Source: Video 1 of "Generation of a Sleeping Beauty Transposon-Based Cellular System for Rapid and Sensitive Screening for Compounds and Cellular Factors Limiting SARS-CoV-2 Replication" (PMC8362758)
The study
The authors engineer human lung-derived A549 cells to stably express the virus receptor ACE2 and the protease TMPRSS2 (line called A549-AT), and test whether infection can be followed automatically by live imaging, in comparison with Caco2 cells.

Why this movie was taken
To follow one field of cultured cells continuously after SARS-CoV-2 is added. The cells are most likely A549-AT and the virus most likely isolate FFM1; the file has no detailed caption, so these, and the virus dose, are not certain. Single grey panel of transmitted light, with no fluorescent marker shown. The movies were recorded as one central image per well with a 10x objective in an automated plate reader at 37°C and 5% CO2. No clock or scale bar is visible in the first and last frames; frame interval and total duration are not known.

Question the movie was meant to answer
Do the appearance of the cells and the area they cover change over time after the virus is added, and if so, how and in what order?

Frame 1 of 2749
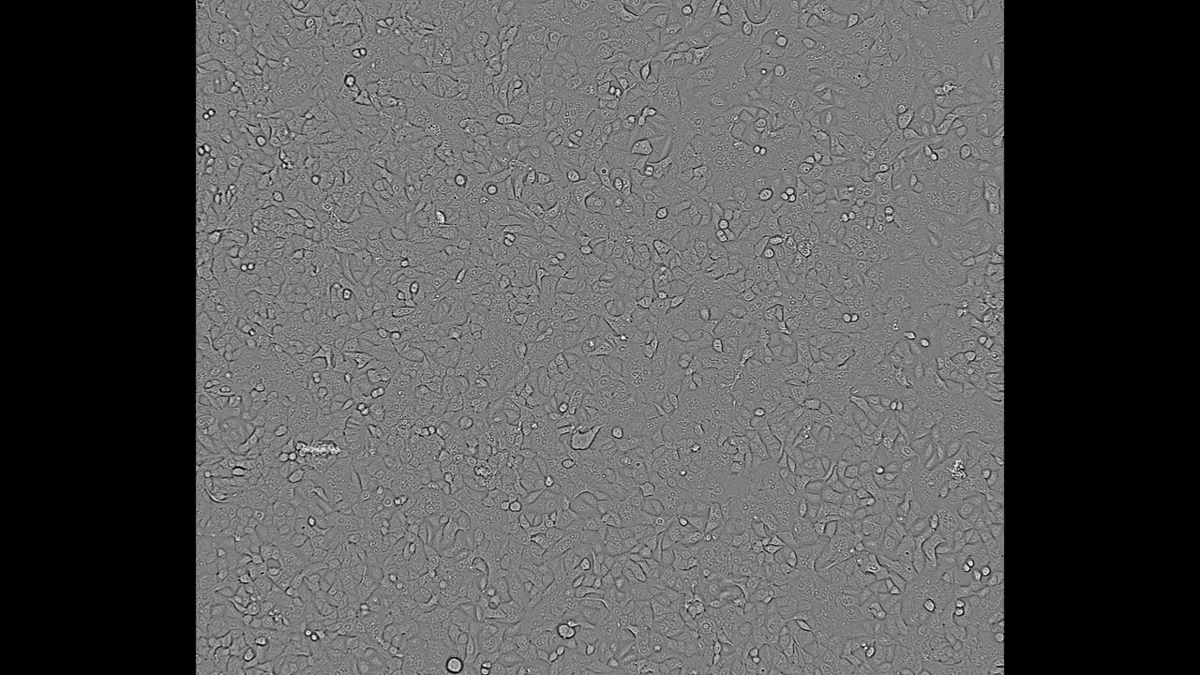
The system is a sheet of adherent epithelial cells, most likely A549-AT, lung-derived cells made to display ACE2 and TMPRSS2. ACE2 is the receptor that the SARS-CoV-2 spike grips, and TMPRSS2 cuts the spike so that it can fuse the viral envelope with the cell's outer membrane. From other work, infected cells turn their cytoplasm over to viral RNA and protein synthesis, and spike reaching their own surface can fuse them to ACE2-bearing neighbours, forming syncytia before or as they die. The experiment asks whether such damage shows up, unlabelled, as changes in cell shape and in the area the cells cover.

At present the sheet looks healthy and nearly confluent. Most cells are spread flat, polygonal to spindle-shaped, with individual borders and many visible nuclei, so their adhesions and cytoskeleton appear intact. Scattered refractile round cells, several in tight pairs, are probably dividing or freshly divided, because cells loosen and round up for mitosis; some single ones could instead be dying. The few granular clumps are probably dead cells or debris. Smooth, low-contrast patches probably hold very thinly spread cells rather than gaps. A few of these patches contain tight clusters of what look like nuclei with no borders between them, so some multinucleate giant cells, or a few very small syncytia, may already be present. No widespread virus-induced damage is evident, though entry and early replication would be invisible here.

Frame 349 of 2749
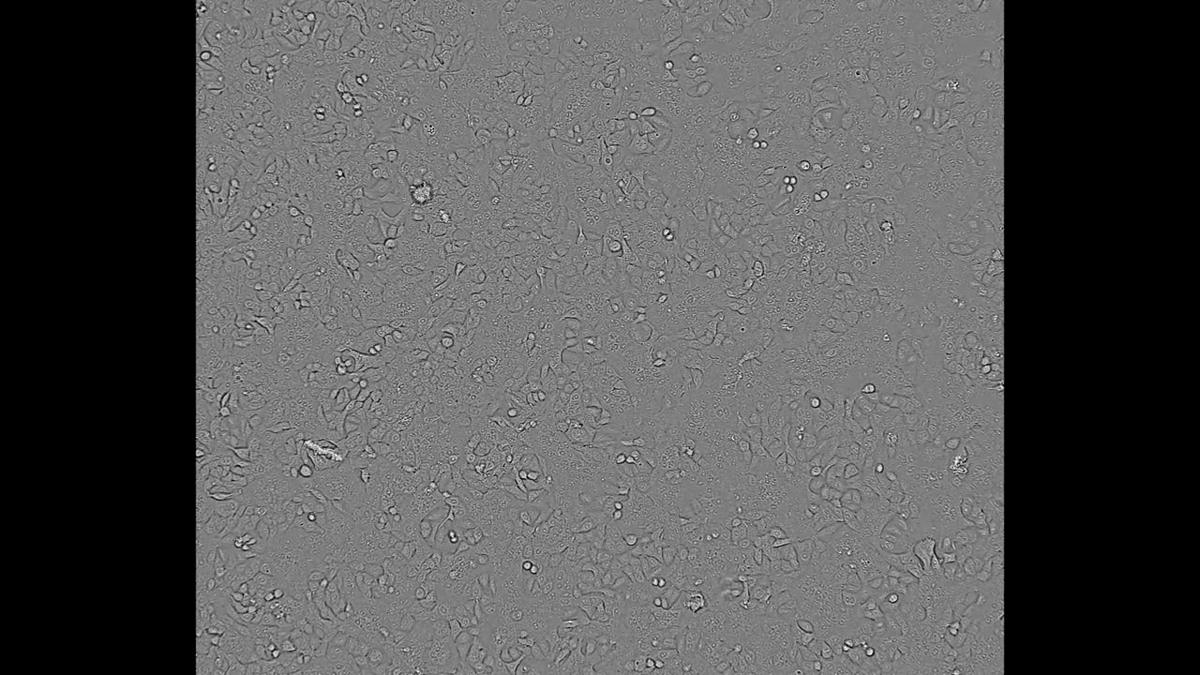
The sheet remains attached, but its organisation is changing: many individual outlines have faded, and flat areas stippled with nuclei and nucleoli now extend between islands of still-distinct cells. Cell-edge contrast has fallen steadily since the start, and the border-free patches have spread around the clusters of nuclei seen in the first frame. This could be early spike-driven fusion into syncytia. The islands and the stippled nuclei stay sharp, so a field-wide focus shift is unlikely, but crowded cells spreading thinner and sealing their contacts could also weaken borders, so fusion is not proven.

The clearest local event is a granular patch in the upper left that enlarges about halfway through the interval from a smaller granular spot, then contracts in place into a rough, refractile mass several times the area of a rounded cell and persists. Its gradual condensation argues against debris landing from above; it is probably a dying giant cell or a small syncytium whose cytoskeleton is collapsing, though virus cannot be confirmed as the cause.

Paired round cells still appear and disappear, so division probably continues. No wide cell-free gaps have opened, suggesting that appearance is changing before covered area.

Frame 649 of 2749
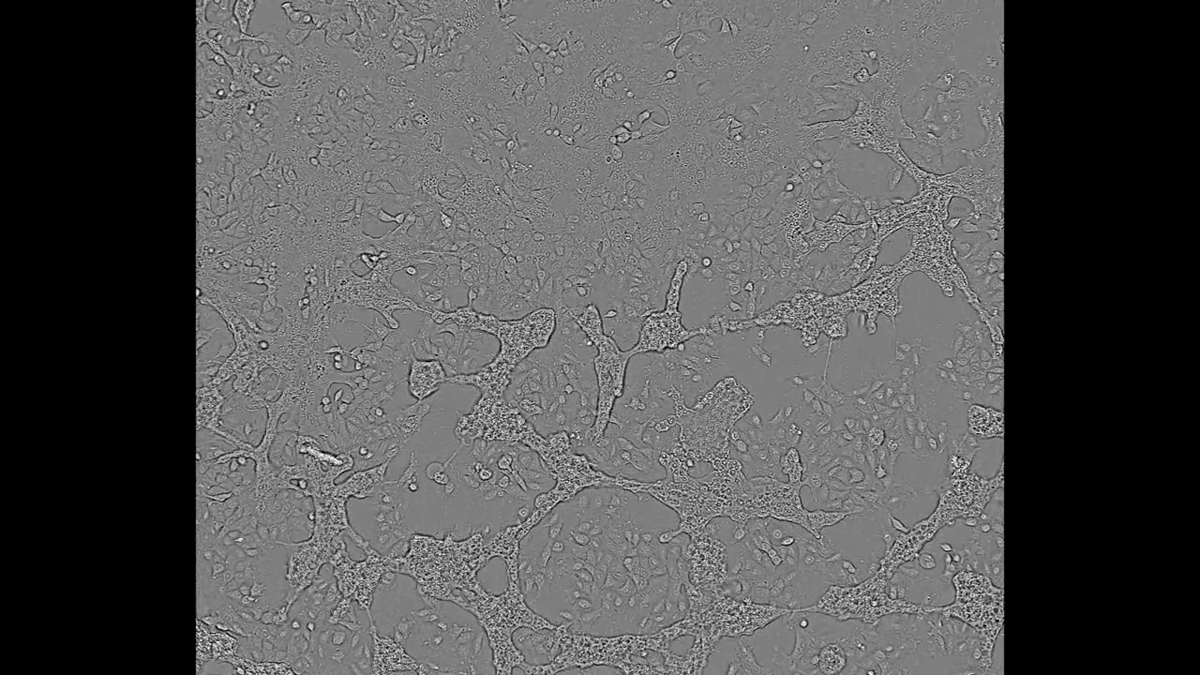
The fused part of the sheet is now collapsing. After little change at first beyond further fading of borders, a granular cord drew together in one corner a little before halfway. Retraction then spread quickly across more than half the field, leaving a branching network with smooth concave edges, as expected of material under tension that is still anchored at a few points.

The flat stippled areas condense into these cords while separate spindle or polygonal cells stay attached in the cleared spaces. That selectivity argues against the whole sheet simply peeling off, and makes syncytia a much stronger reading than the thin spreading I allowed earlier. Probably actomyosin tension outpulls failing adhesions, and shared cytoplasm passes the pull or injury along. Infection timing could also set the front.

Covered area is now falling, after the change in appearance, but only modestly so far, because many unfused cells remain spread where the syncytia withdrew. The upper side is still largely flat, though small openings already show at one of its corners. The earlier granular mass dwindled before this collapse, so it did not seed it.

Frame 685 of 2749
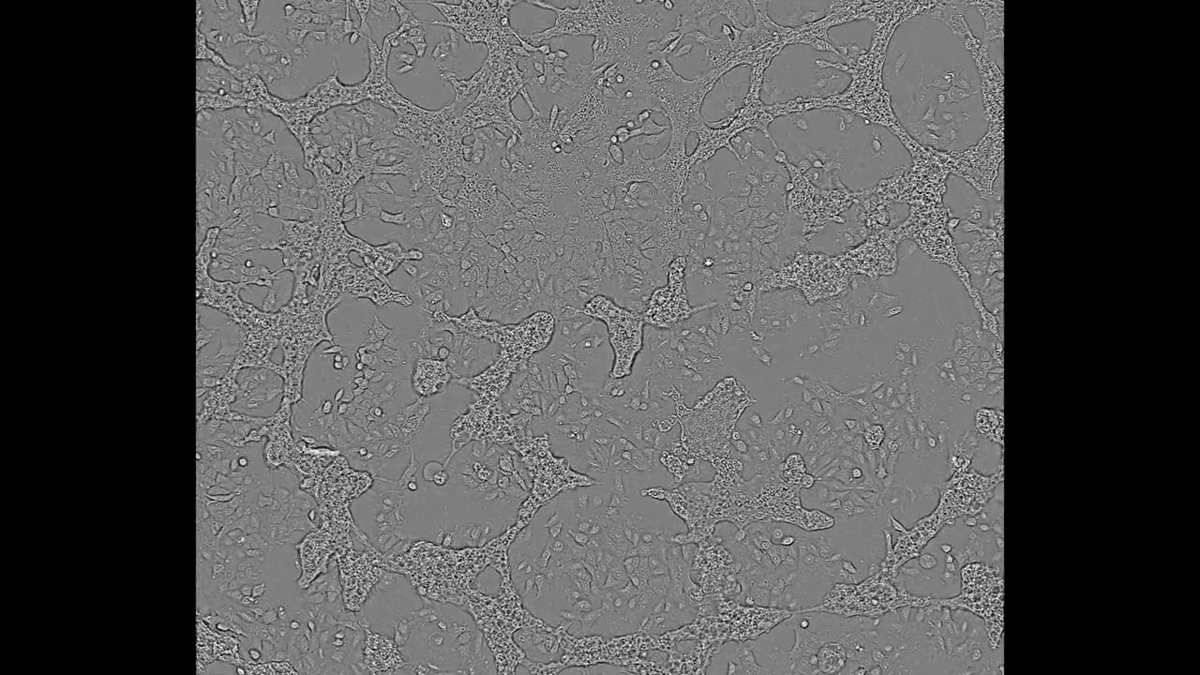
The collapse has now reached most of the syncytial sheet that was still flat, in only 36 frames. The side region next to the existing cords thickened first. Openings then grew from both upper corners and widened inward, leaving an upper central patch as the last largely flat, stippled area. Fresh retraction at the upper left, away from the main cords, suggests several syncytia reaching the same failing state, rather than one pull sweeping across, though hidden continuity could still link them.

The older cords are meanwhile breaking. The bridge between two large lower masses thinned and parted late in the interval, and its ends drew back into blunt stumps; the central branched piece also lost its link to a neighbouring cord and shortened. This recoil directly supports tension, although stored elasticity and active actomyosin would look alike.

Separate cells remain spread in the cleared spaces, so covered area falls without emptying completely. They were probably not fused, but may still be infected.

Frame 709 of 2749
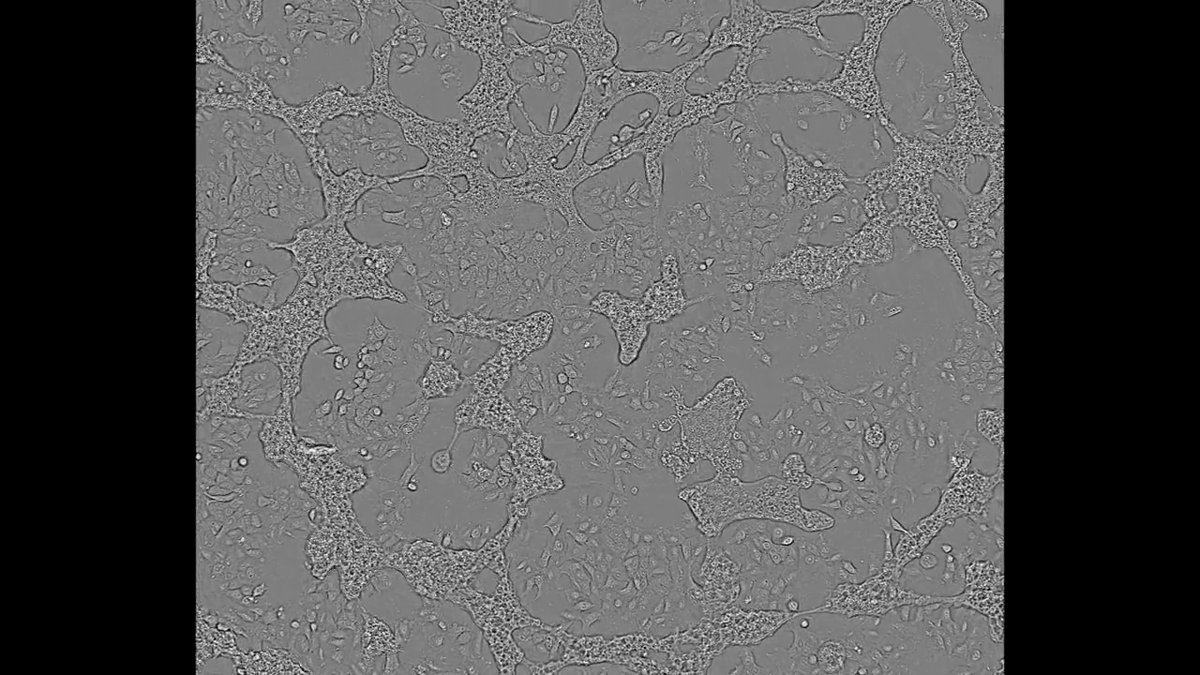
The last broad flat stretch of syncytium, the upper central patch, is now giving way, joining the surrounding cords within 24 frames. Its sheet first split around enlarging openings, and the material between them then narrowed into strands; only a diffuse, stippled lower fringe still looks partly spread. The strand descending toward the central branched piece sharpened, thinned at its lower end, then let go and shortened into a blunt spur. Contraction and loss of adhesion therefore seem to run in sequence: material gathers between anchors, then recoils as the weakest one fails.

Elsewhere the older cords largely hold their positions while losing pointed attachments. The lower central mass pulled in its side projection and became smoother, probably because tension now acts against fewer adhesions. These are changes of shape, so they do not show whether the syncytia are already dead.

Individual cells stay spread where the patch withdrew, so the fall in covered area still mainly reflects syncytial retraction.

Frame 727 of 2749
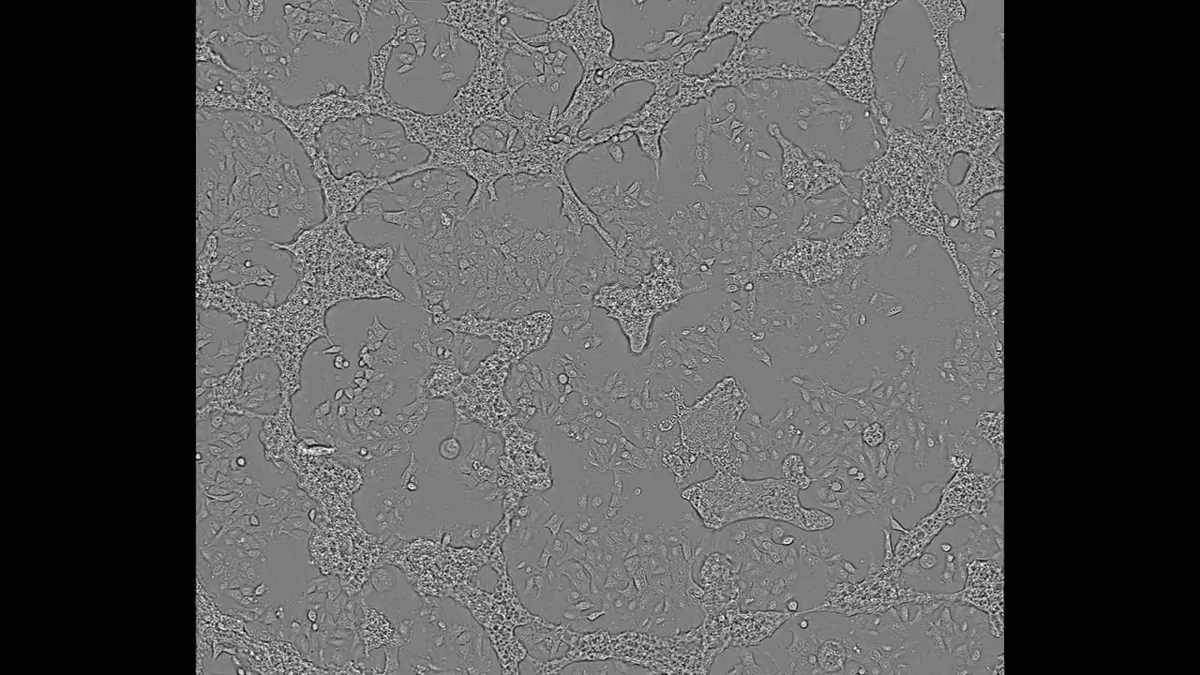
The last broad syncytial sheet has finished drawing into cords. Its upper central remnant first opened along its lower side, leaving a smooth clearing and a spray of fine strands. The strands then gathered side by side into one tapering arm that still reaches toward the central branched piece. The arm looks like material left between anchors as the sheet withdrew, so I read it as retraction rather than migration.

Older syncytial masses are mostly compacting. The central piece shortened its lower spur and blunted its upper arm, and a small lump beside the left central cord was drawn into it. From the same cord hangs a large round body, probably a swollen cell or a pinched-off piece of syncytium. Its tether thins but is still faintly visible, and the body moves closer to the cord, as expected if the tether is pulling it in. Residual contractility or passive elasticity could drive all this.

Many separate cells stay spread below the withdrawn edge, so part of the stippled fringe I called syncytium was probably individual cells. The loss of covered area is now slowing.

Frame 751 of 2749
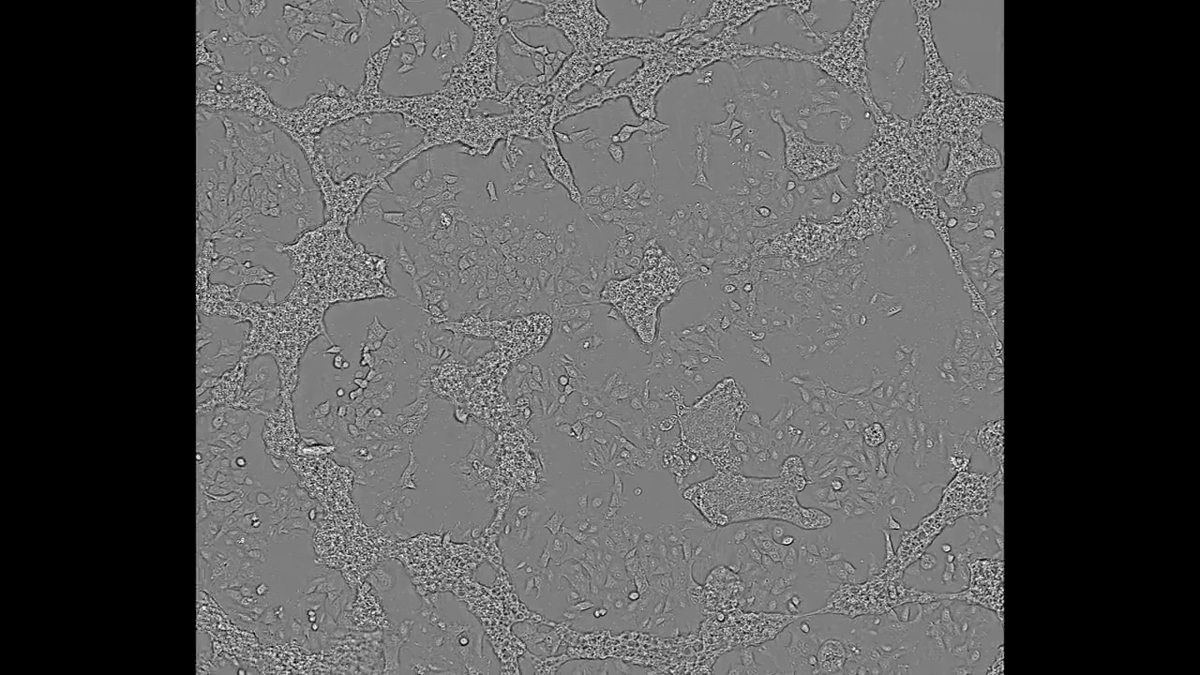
The syncytial network is now compacting and its strands are merging, with little flat syncytium left to withdraw. In the upper network, the slit-like openings between neighbouring cords narrowed and a rounded opening largely closed. The spindle cells inside it were lost from view; they may have been overrun, or fused in, which I cannot tell apart here. Below it, two pointed attachments drew up early, leaving a smoother edge and one spindle-shaped cell alone on the cleared surface. The cord therefore let go of that cell instead of carrying it along, so it had probably not fused.

The tapering arm shortened steadily, trailing a fine thread and narrowing at its base. It never joined the central piece, which supports retraction over migration.

The tethered round body left its place by frame 731, and at the same moment an angular lump appeared on the cord where the tether was rooted, then shrank to a small nub. It was therefore probably hauled in along its tether, although detachment of the body with recoil of the tether's foot would look similar. The two lower central masses barely changed, so tension and adhesion are probably near balance there, while separate cells remain spread.

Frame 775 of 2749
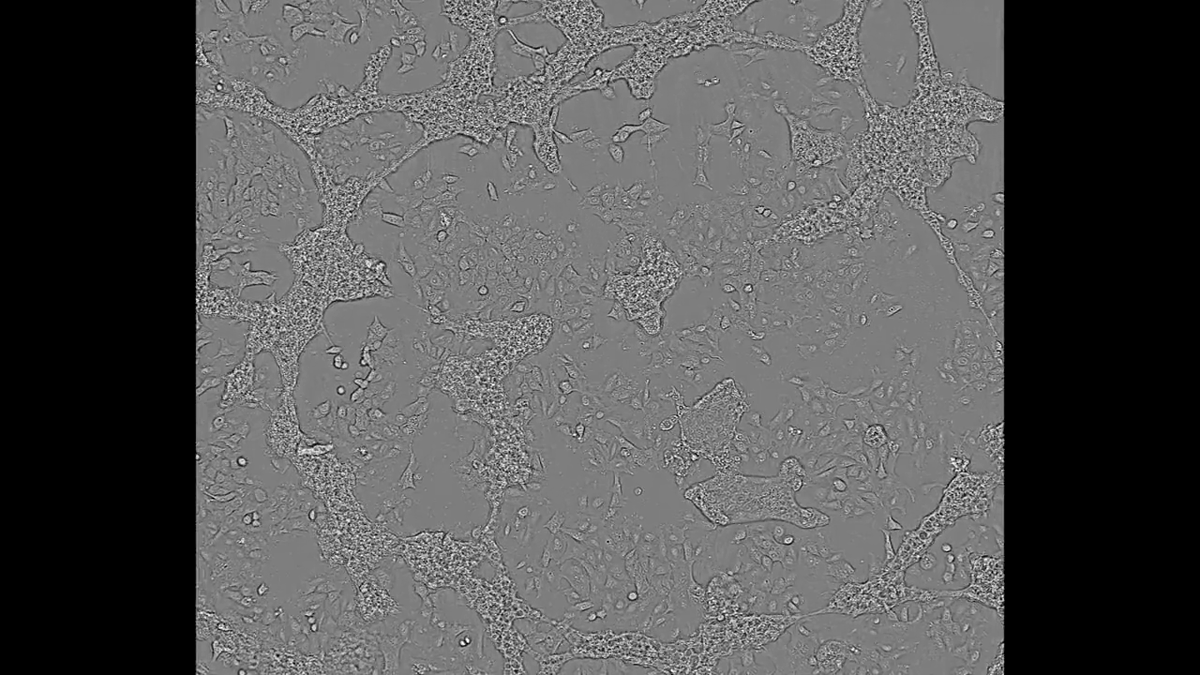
The syncytial masses keep compacting slowly, now mostly by narrowing and pulling in their remaining arms. On the right, the arm reaching toward the central piece narrows and swings upward: its lower edge withdraws and exposes individual cells, while its tip stays about as far from the large mass as before. It is therefore peeling off along one side rather than shortening end-on. The slit between that mass and its outer lobe closed, and the neighbouring triangular patch shrank from its outer and lower edges. The tapering upper arm also shortened further, while a small clump beside the left cord contracted into a more isolated body. Residual contractility or elasticity still fits all of this; the two lower central masses, almost unchanged, are probably held by adhesions that have not failed.

Near the right arm, two round cells each became a tight pair by frame 767, as expected of mitosis. So at least some unfused cells are probably still dividing amid the collapse, suggesting that they are uninfected or not yet badly impaired. Without a viral marker, I cannot tell which.

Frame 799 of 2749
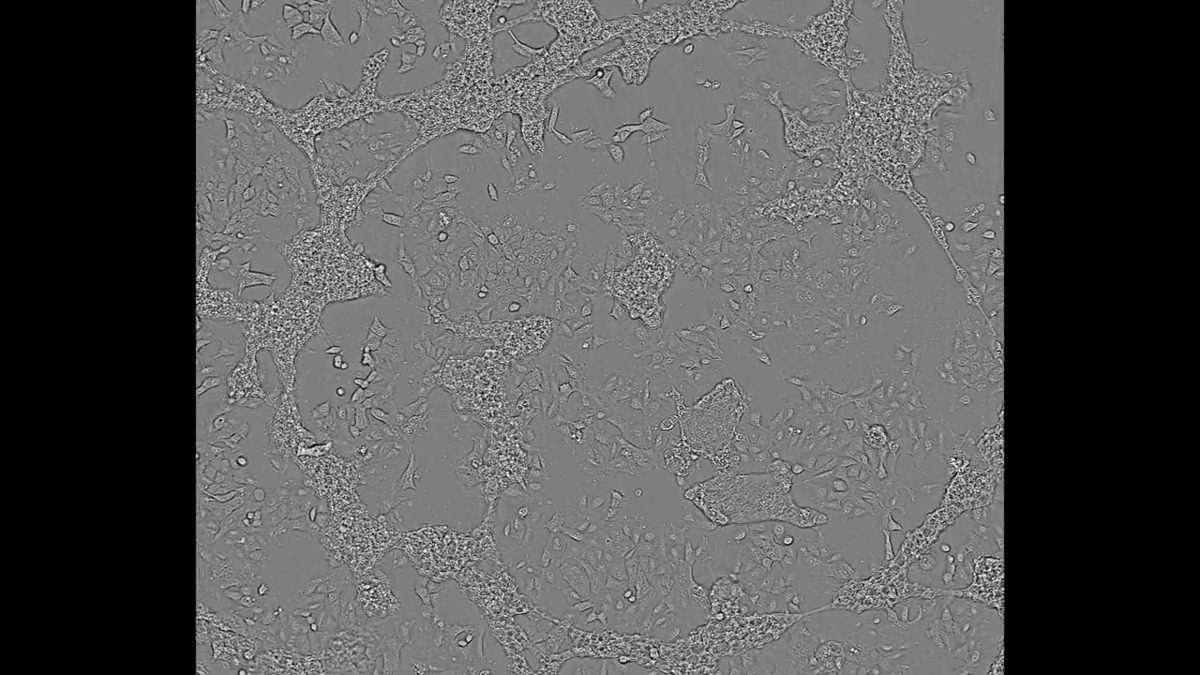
The large right-hand syncytium has lost its anchor on the outer side, and its mass is settling toward the remaining attachments. Its arm toward the field's edge drew in progressively, leaving a ragged lobe and cleared surface. The body and its upper strand shifted inward, narrowing the gap to the triangular patch. The inward shift fits a tug between anchors, in which losing one side moves the balance point, although ongoing contraction could add to it.

The opposite arm kept swinging upward and away from its lower edge without its tip shortening. It reached the tight cell pair near its tip and exposed more spread cells beneath. It also became coarser and lumpier, probably because it is less stretched or starting to fall apart.

The tapering upper arm shortened to a blunt stub, leaving a slender cell beside it. The two lower central masses still hold, and most separate cells remain spread, so the loss of covered area stays slow and local.

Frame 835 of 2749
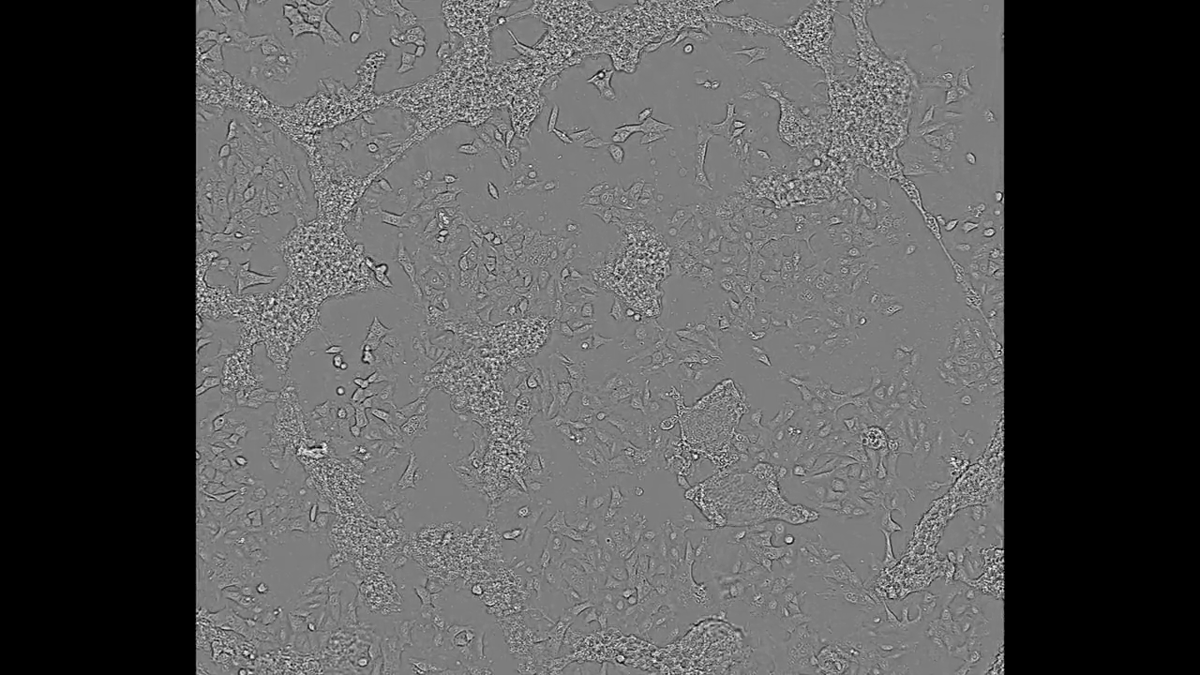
The syncytial network is now breaking into separate islands as its most stretched links fail one after another. The thin bridge along the lower edge parted first, by frame 805. Its two ends then drew back over many frames, one rounding into a smooth lobe and the other shortening toward the right-hand cord. The fine link beneath the left central branched cord was lost next, and the left cord's narrow waist parted only around frames 829 to 835. Slow recoil after each break suggests viscous material or continuing contraction, more than a simple elastic snap. The lower-left pieces have softer edges and fainter texture, perhaps because they relaxed once released, though focus could contribute.

The large right-hand syncytium pulled in its ragged outer lobe, exposing spread cells where it had lain, so those cells were probably underneath and unfused. At least one round cell beside the left mass became a tight pair by frame 811, so division probably continues. The two lower central masses still hold.

